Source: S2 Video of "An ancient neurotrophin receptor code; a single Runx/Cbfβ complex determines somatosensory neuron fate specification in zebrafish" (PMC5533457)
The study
The authors use zebrafish larvae carrying mutations in runx1, runx3 or cbfb to ask what these transcription factors and their cofactor do in the development of somatosensory neurons, and test how the larvae behave towards heat, touch and the noxious chemical AITC (allyl isothiocyanate).

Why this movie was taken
It belongs to a tail-deflection test comparing wild-type and runx1 W84X (truncation) mutant larvae given AITC, vehicle or touch. This one is a mutant given vehicle only (1% DMSO, no AITC). The larva is embedded in 1.5% agarose with the agarose around the tail cut away so that the tail is free. The solution is puffed onto the tail in a 50 ms pulse; phenol red makes the puff visible as a pink-red cloud. Single view, ordinary colour video, no fluorescent marker, camera at 60 frames per second; no clock or scale bar. Age is 3 days post fertilization in the methods, 5 in the results text. The plain green first frame shows no larva. Identified by caption and file order; no label in the frames.

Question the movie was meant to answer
Does the tail of a runx1 mutant larva move when vehicle solution is puffed onto it, and if so, when and how?

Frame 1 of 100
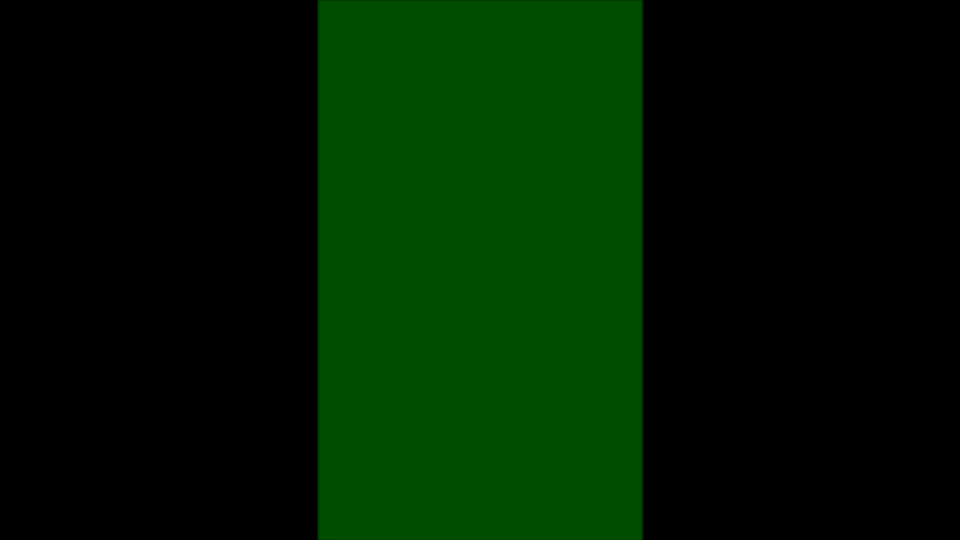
The system is the touch and chemical escape circuit of a runx1 W84X mutant zebrafish larva, held in agarose with its tail free to bend. In zebrafish larvae generally, Rohon-Beard neurons, increasingly joined by dorsal root ganglion neurons, send bare endings into the tail skin. Some respond to mechanical force, while others carry TRPA1, the channel that AITC opens. Their spikes excite spinal interneurons and hindbrain neurons, which drive motor neurons and the trunk muscle on one side, bending the tail, often within tens of milliseconds. In mammals, Runx1 with its cofactor Cbfb helps specify nociceptor subtypes [PMC4657622], so losing it could alter which stimuli these neurons detect.

Here the puff carries only 1% DMSO, so TRPA1 should get no AITC drive. What remains is the weak mechanical push of a 50 ms jet, about three camera frames, and any irritation from the vehicle. The movie therefore tests whether the puff itself evokes movement. A passive push should follow the jet and then relax; a muscle-driven bend could outlast it or go against it. Spontaneous movement is also possible.

This blank frame is a failed video decode rather than a recorded scene, so the tail's resting posture and activity before the puff are still unknown.

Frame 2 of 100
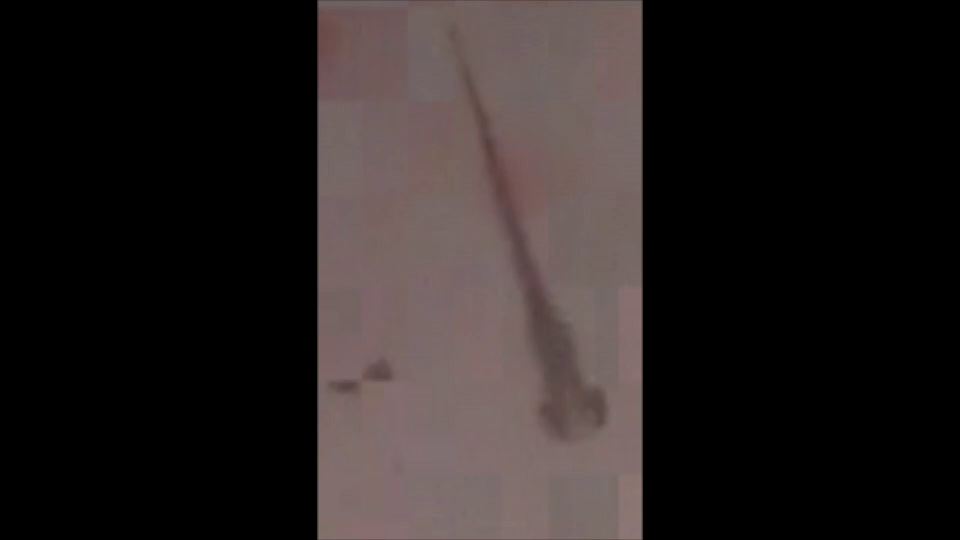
The mutant larva's trunk and tail are held straight, with no bend to either side, as expected when neither side's axial muscle is contracting more strongly than the other. The head, with its two dark, pigmented eyes, and the broader trunk lead into a tail that tapers in nearly one line to its tip. At this coarse level the body axis has formed normally, so a later lack of bending would not be easily explained by a curved or stunted tail. The posture says nothing about whether the sensory neurons are intact.

One image cannot show whether the tail is still or passing through straight during a movement. Faint reddish patches beside the mid-tail and in the far corner beyond the tail tip could be phenol red leaking or arriving, but blocky compression makes colour unreliable here, so the puff cannot yet be timed. This straight posture is the provisional reference for judging later deflection.

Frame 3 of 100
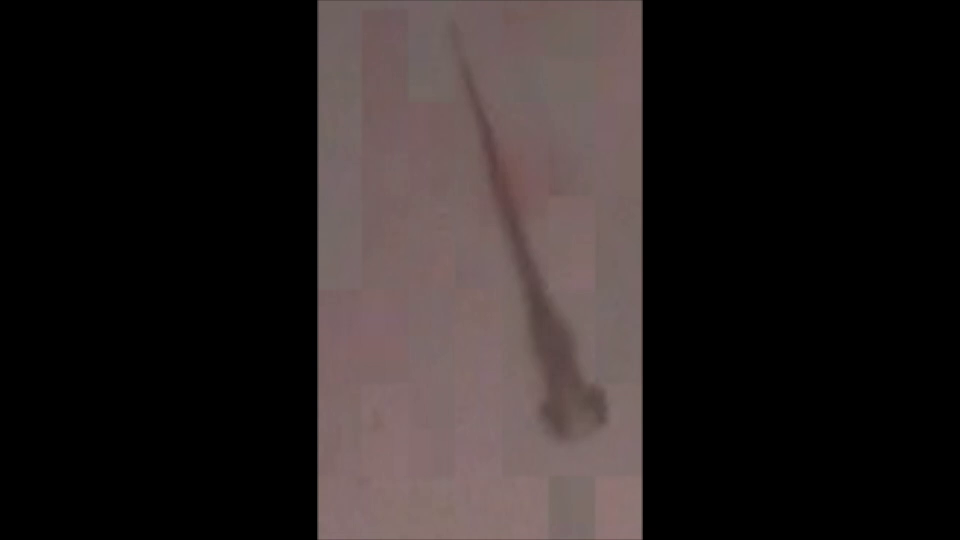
The mutant's tail holds the same straight line from trunk to tip as in the previous frame, so its axial muscles produced no visible net bend over this interval. That agreement supports a tail at rest rather than one caught passing through straight during a swim stroke, although two images cannot exclude a brief twitch between them.

The reddish patch beside the mid-tail persists in the same place, while the one in the far corner has gone, so the corner patch was probably compression colour. The persistent patch is more likely to be phenol red, either a little vehicle leaking from the pipette or the edge of a puff, but it has not clearly spread. If vehicle is already touching the skin there, it has not yet driven the sensory neurons strongly enough to evoke a visible tail bend. Without a clear puff onset, this cannot be counted as a failure to respond.

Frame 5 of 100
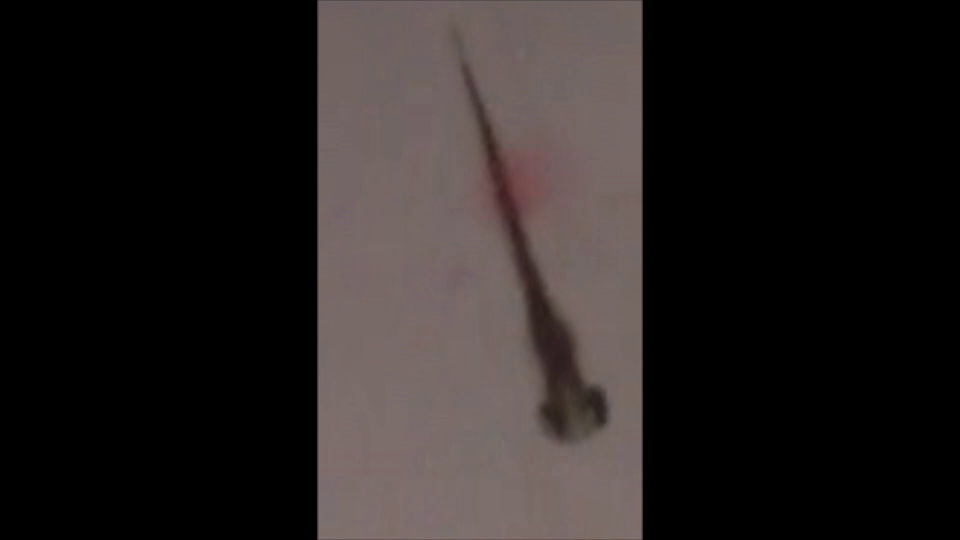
The mutant's tail rests straight with vehicle beside it at mid-length. A compact phenol red cloud overlaps the tail, densest along one flank with a fainter fringe across the other. Seen from above, dye over or under the tail looks the same as dye on it, so contact with skin that should carry touch-sensitive and TRPA1-expressing endings is likely but not shown. The tail keeps its straight line to the tip, showing neither a passive push nor a muscle-driven bend.

The cloud confirms that the earlier mid-tail patch was vehicle. It looks stronger here mainly because the image is fully refreshed at this frame, which also explains the darker body, so the vehicle was probably present from the start and its arrival cannot be timed. The tail lies on the same line as in the blurred frames before, which supports rest.

Without AITC, little TRPA1 drive is expected. The cloud shows no sign of being driven against the tail, so it may be vehicle leaking from the pipette rather than the puff, and the touch neurons may not yet have had a stimulus to respond to.

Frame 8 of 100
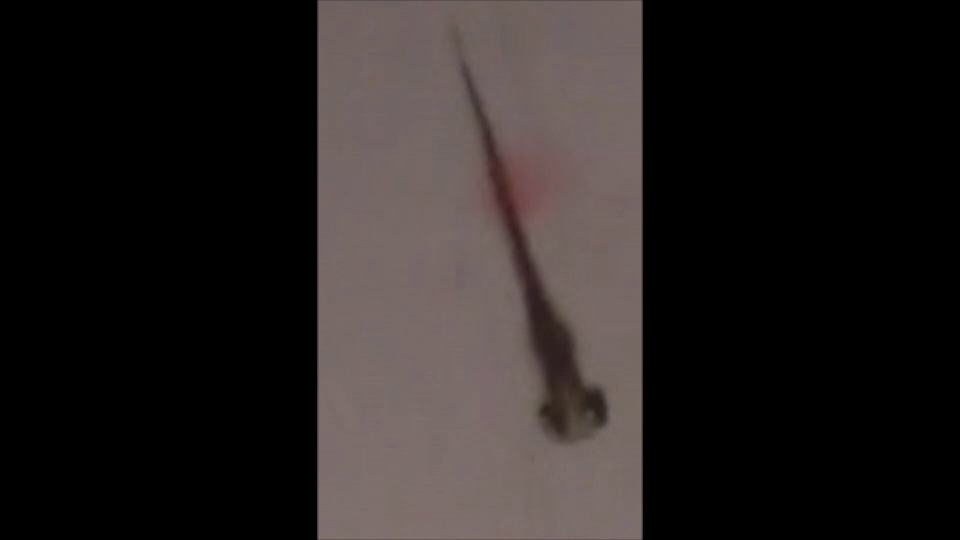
The mutant's escape circuit stays silent in its motor output: the tail keeps its straight line through every frame of this interval, with neither a twitch nor a passive push, while vehicle remains beside the mid-tail. If these are consecutive camera frames, the interval lasts about 50 ms. Touch-evoked bends in zebrafish larvae often start within that time, so the solution lying here is not driving a fast touch response.

The phenol red cloud barely grows or drifts, with at most a slightly softer outer edge. A jet being pushed out should spread visibly, so this is probably a small amount of leaked vehicle lingering at the pipette, or the remains of a weak puff, and the real puff may still be coming. Stationary fluid exerts little force on the skin, so the stillness does not yet tell us whether the mutant's touch neurons work.

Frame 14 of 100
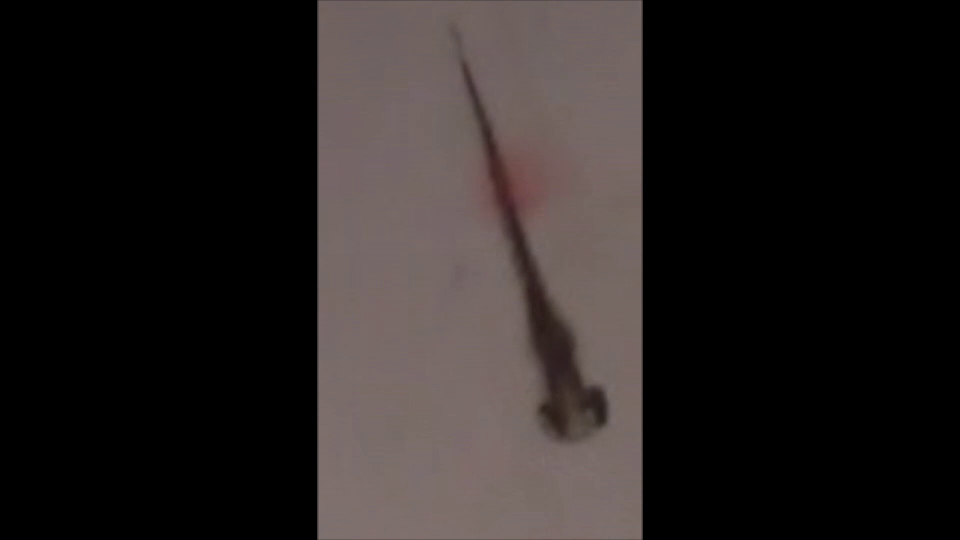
The mutant's motor circuit stays quiet for about another 100 ms if the frames play at camera rate: the tail holds its straight line from trunk to tip, with no twitch, swim stroke or passive displacement. From the first clear view of the vehicle, this makes roughly 150 ms beside or on the skin without a bend, so lingering 1% DMSO with phenol red is not evoking a fast escape. A slower chemical response is still possible, and there has been no spontaneous movement.

The phenol red cloud neither grows nor shifts beyond frame-to-frame flicker. A 50 ms pulse would fit inside this interval, so no obvious new puff was delivered. Diffusion moves a small dye only about ten micrometres in this time, so a steady cloud means still fluid, whether leaked or left by an earlier puff. The touch neurons are probably getting little mechanical drive, and their function remains untested here.

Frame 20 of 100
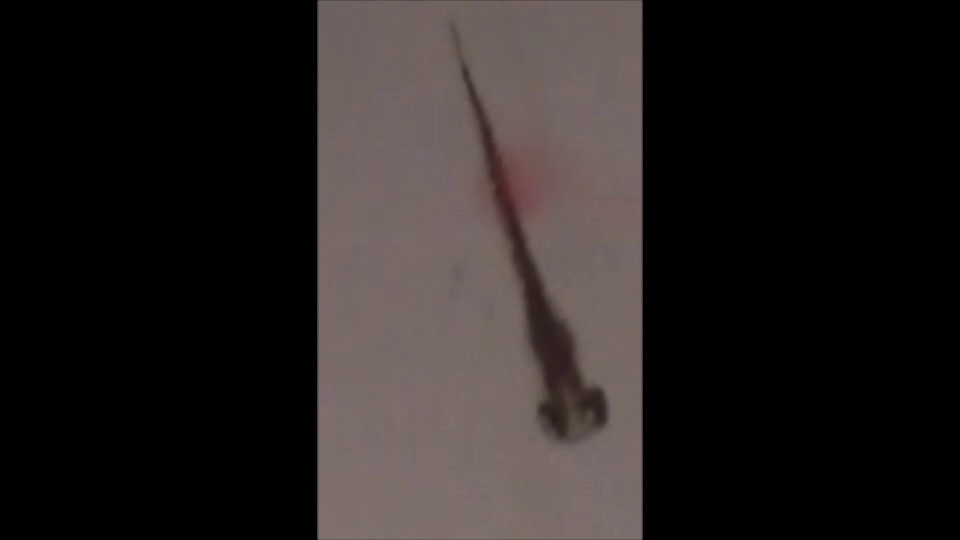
The mutant's motor circuit remains quiet for another six frames, about 100 ms at camera rate. The tail keeps its straight line to the tip, and the small differences along its outline are no larger than the flicker between neighbouring frames, so there is neither a muscle-driven bend nor a passive push. The phenol red cloud also stays put beside the mid-tail, so still no fresh jet has been delivered.

Vehicle has now lain beside or on the skin for about 250 ms in clear view. That is well past the usual latency of a touch escape in zebrafish larvae, and makes a delayed fast response to whatever brought this fluid here less likely. A response through chemically sensitive endings can be slower, because solute must first reach them through the skin and depolarise them, so this window does not exclude one. The stillness fits a vehicle that provides little drive, but it cannot separate this from reduced sensitivity in the mutant.

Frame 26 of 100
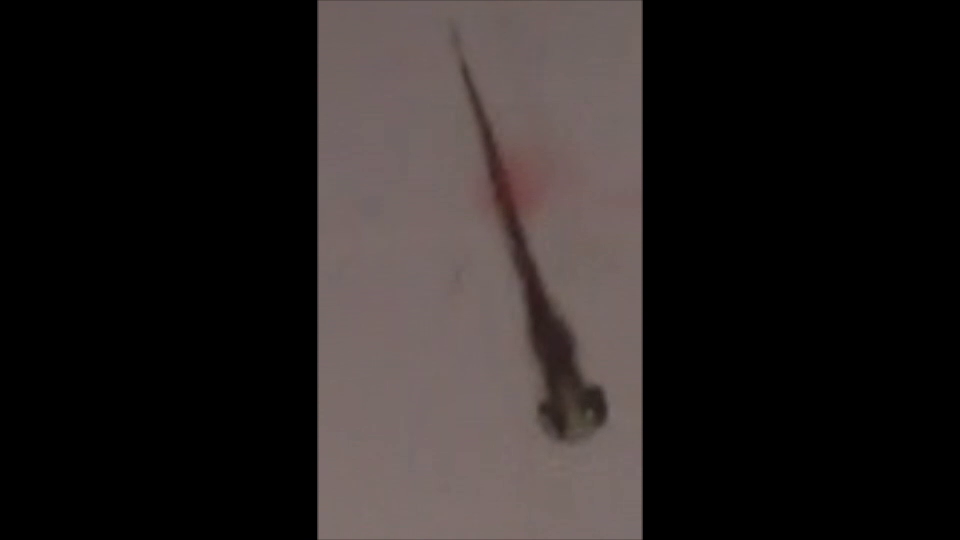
The mutant's motor circuit remains silent for another 100 ms or so at camera rate. The tail keeps its straight line in every frame, and the small changes along the trunk outline come and go like flicker, so they are not muscle contraction. The vehicle has now been in clear view at the tail for about 350 ms without a bend, passive push or spontaneous twitch.

The phenol red cloud stays along the same flank, so no fresh jet has arrived. A faint reddish streak extends from that side, near the cloud's level, and is probably dye in or along the pipette, which would make a leak at its tip a good explanation for the standing cloud. If so, the skin's touch endings have had no sharp mechanical stimulus yet, and this stretch is best read as a baseline: resting 1% DMSO beside the tail does not trigger escape.

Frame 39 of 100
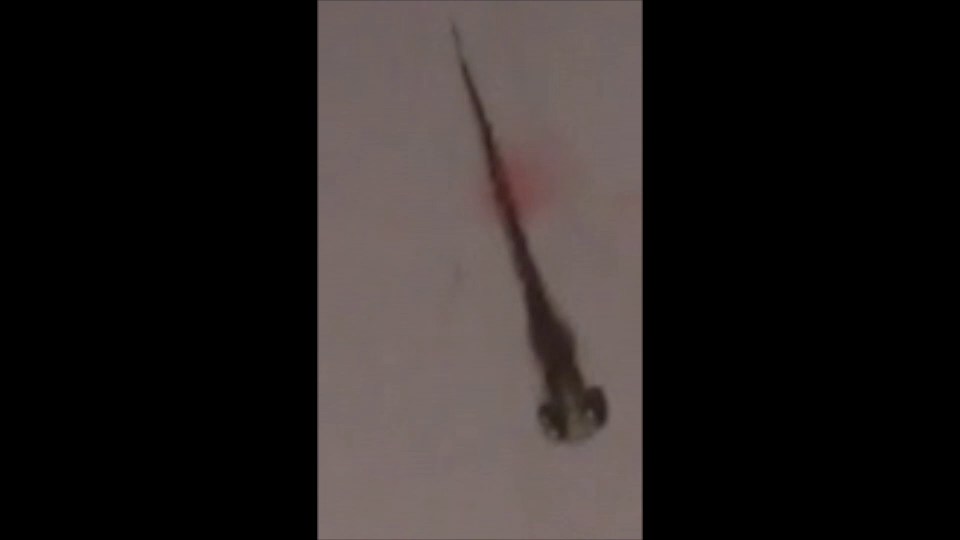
The mutant's motor circuit stays quiet for another 13 frames, about 220 ms at camera rate. Trunk and tail keep the same straight line in every frame, and the small changes at the eyes and along the outline are no more than image flicker. In zebrafish larvae an escape bend and the swimming that follows usually last well over 100 ms, so one starting here should have been caught.

The vehicle has now been in clear view at the tail for about 570 ms. The phenol red cloud neither spreads nor drifts, so the touch endings still receive no visible new push. This lengthens the window in which a slower, chemically driven response could have appeared, and makes strong irritation by 1% DMSO less likely, though it cannot separate a harmless vehicle from reduced sensitivity in the mutant. The streak on the cloud's side weakens and returns only with image flicker and keeps its place, so it still fits a pipette with a small leak at its tip.

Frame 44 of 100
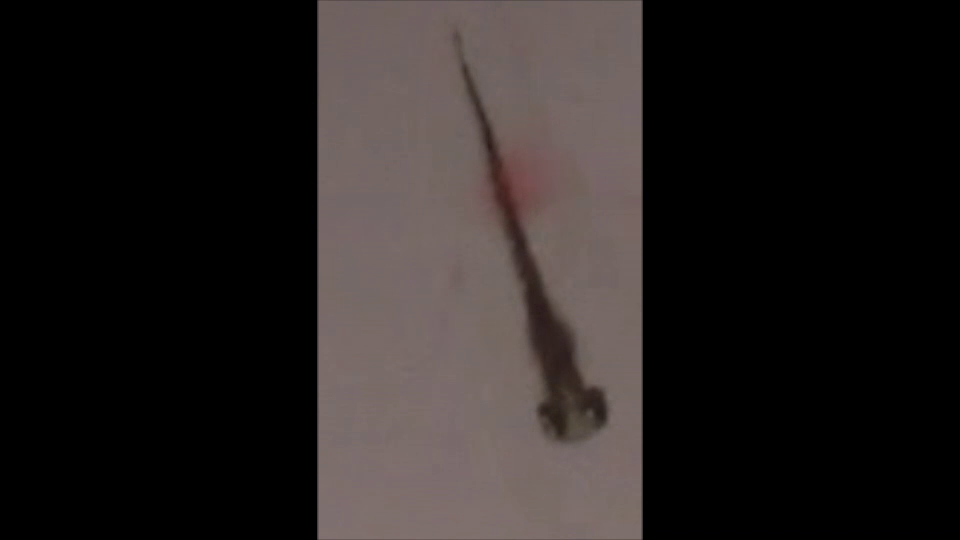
The mutant's motor circuit stays quiet for another five frames, about 80 ms at camera rate. Trunk and tail keep the same line in every frame, and the tip's slightly different outline is faint-edge flicker rather than a bend, because the thicker tail below it does not move. The vehicle has now been in clear view at the tail for about 650 ms without a twitch or passive push.

The phenol red cloud stays along the mid-tail flank, its fringe varying only within flicker, so there is no sign of a new jet pressing on the touch endings. The continued quiet fits a vehicle that gives the sensory neurons too little drive to recruit the escape circuit. It still cannot show whether those neurons are less sensitive in this mutant, nor whether the 50 ms puff came before the clear view or is yet to come.

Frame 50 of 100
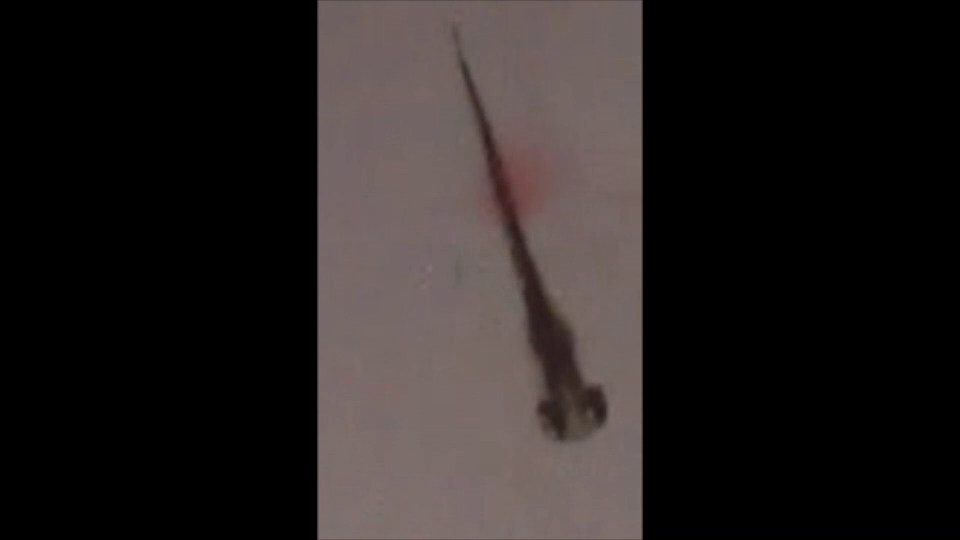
The mutant's motor circuit stays quiet for another six frames, about 100 ms at camera rate. The tail keeps its line from trunk to tip in every frame, and its slightly crisper outline at the end comes with a sharper image, not a contraction. The vehicle has now been in clear view at the tail for about 750 ms without a twitch or passive push.

The phenol red cloud keeps its place and extent, looking only a little flatter as the image changes. Larvae of this age are usually about 3.5 to 4 mm long, so the cloud spans a little over half a millimetre, while a small dye would diffuse only some tens of micrometres in this time. Still water alone could therefore hold a cloud steady, whether it leaked or was puffed before the clear view. A leak remains the likelier source, because dye also stands at the pipette tip before the jet in the study's two AITC movies. On that reading this quiet is baseline, and the touch endings have yet to be pushed.

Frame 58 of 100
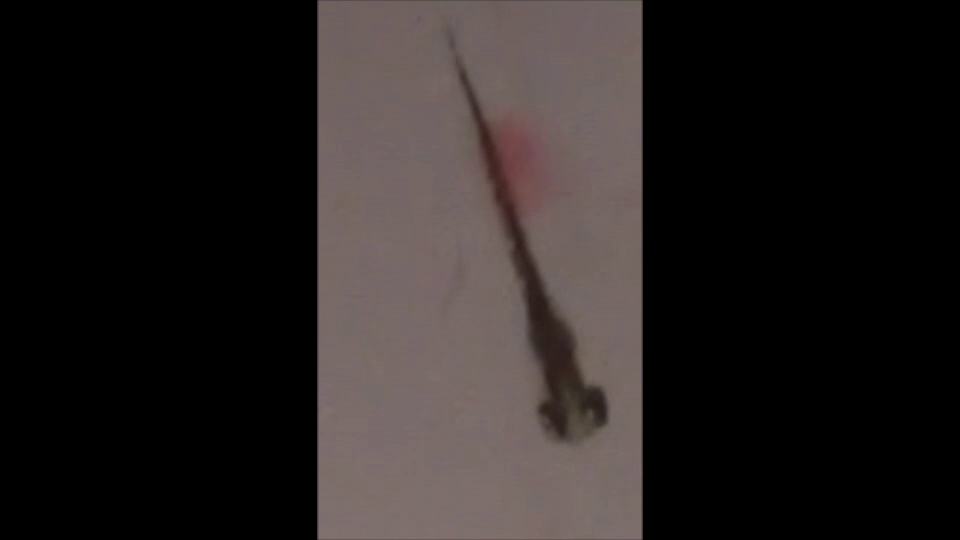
The vehicle jet has now struck the mutant's tail, giving its touch endings their first clear mechanical push. The onset falls between frames 55 and 56: the phenol red cloud strengthens and extends along the same flank toward the tip by about 7% of body length, and by frame 57 the fringe on the opposite flank has faded. At frame 56 the tail from the cloud to the tip is displaced away from the jet, within one frame, or about 17 ms. The tip lags slightly and peaks at frame 57, about 3% of body length off its line, or roughly 0.1 mm. By frame 58 the far tail has swung more than half of the way back; the trunk and head stay put.

This is probably fluid pushing a flexible tail that then recoils, since the shift is small, starts with the jet and is already reversing. Direction alone cannot settle it: touch escapes in zebrafish larvae also start with a bend away from the touched side [PMC4904276], but far more strongly. The muscle may still be within its reflex latency. The standing cloud seen before was probably a leak, and the long quiet stretch the baseline.

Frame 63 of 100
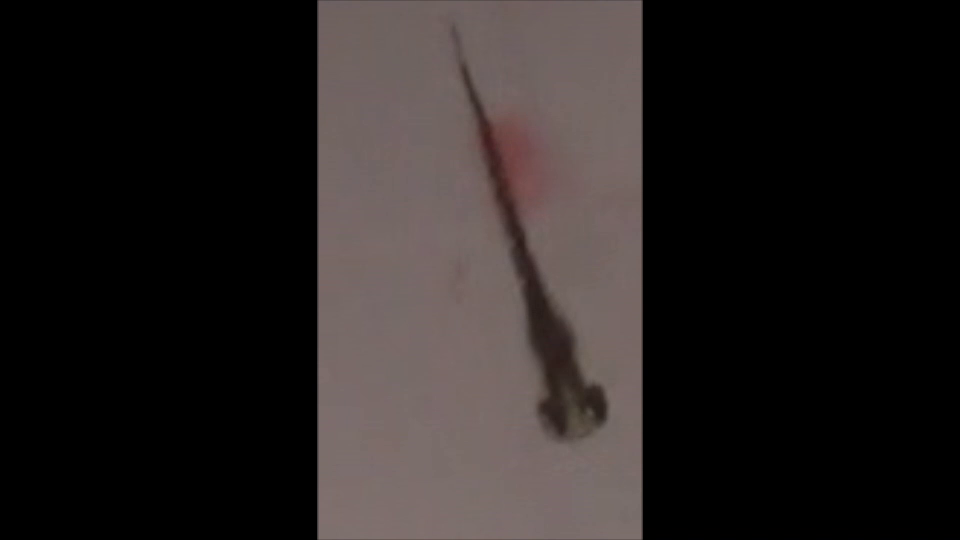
The mutant's tail completes its return to the resting line without an escape bend, so the jet's push seems to have moved it without recruiting the motor circuit. The small offset left at frame 58 shrinks with each frame and is lost in image flicker by about frames 60 to 62, while trunk and head stay put. The push took about one frame, but the return took roughly four to five, about 70 to 80 ms, slowing as it neared rest and showing no overshoot. That is what stretched tissue should do when it recoils through water while the flow dies away. A weak muscle contraction cannot be excluded, but a reflex bend would normally be larger and often followed by alternating strokes.

The phenol red cloud keeps its new, larger extent against the jet-side flank, and the opposite fringe stays faint, so the vehicle the jet delivered has not been stirred away. The jet arrived roughly 100 to 130 ms ago, at or beyond the 100 ms within which water-jet escapes are counted in other work on larvae [PMC8503961]. Its force was probably below threshold, though reduced touch sensitivity in the mutant would look the same.

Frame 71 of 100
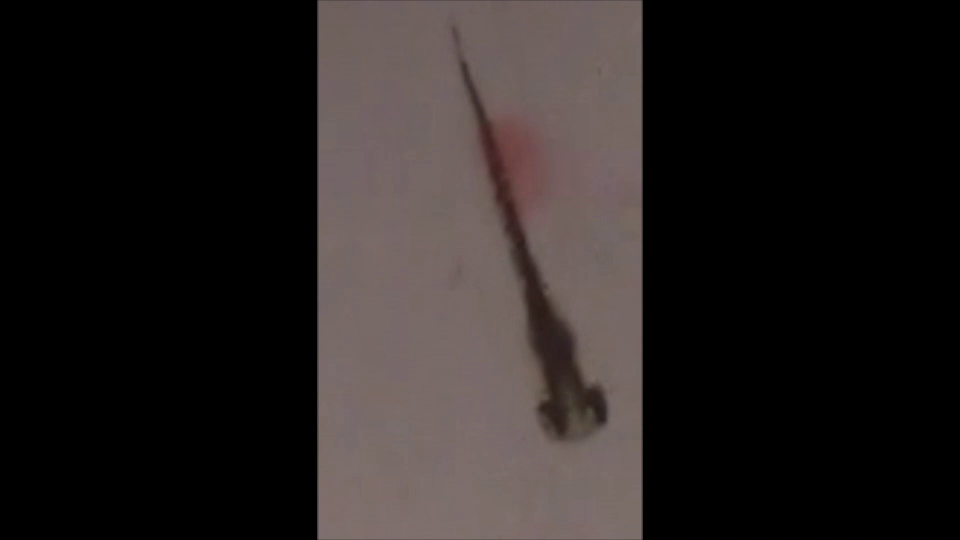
The mutant's tail is at rest, and no escape follows the jet. Through all eight frames, about 130 ms at camera rate, the tail stays on the line it held before the jet, with no drift in either direction, while trunk and head stay put. Resting there without a second stroke supports passive recoil over a muscle-driven bend, which would probably have continued into alternating swimming.

The jet arrived roughly 230 to 270 ms ago, so a fast touch reflex is now unlikely: the push probably left too few touch neurons firing to recruit the escape circuit. The phenol red cloud still lies along the mid-tail flank, so the skin probably remains exposed to 1% DMSO. With no AITC to open TRPA1, continued quiet is expected, although a slower chemical response is not excluded and reduced sensitivity in the mutant would look the same.

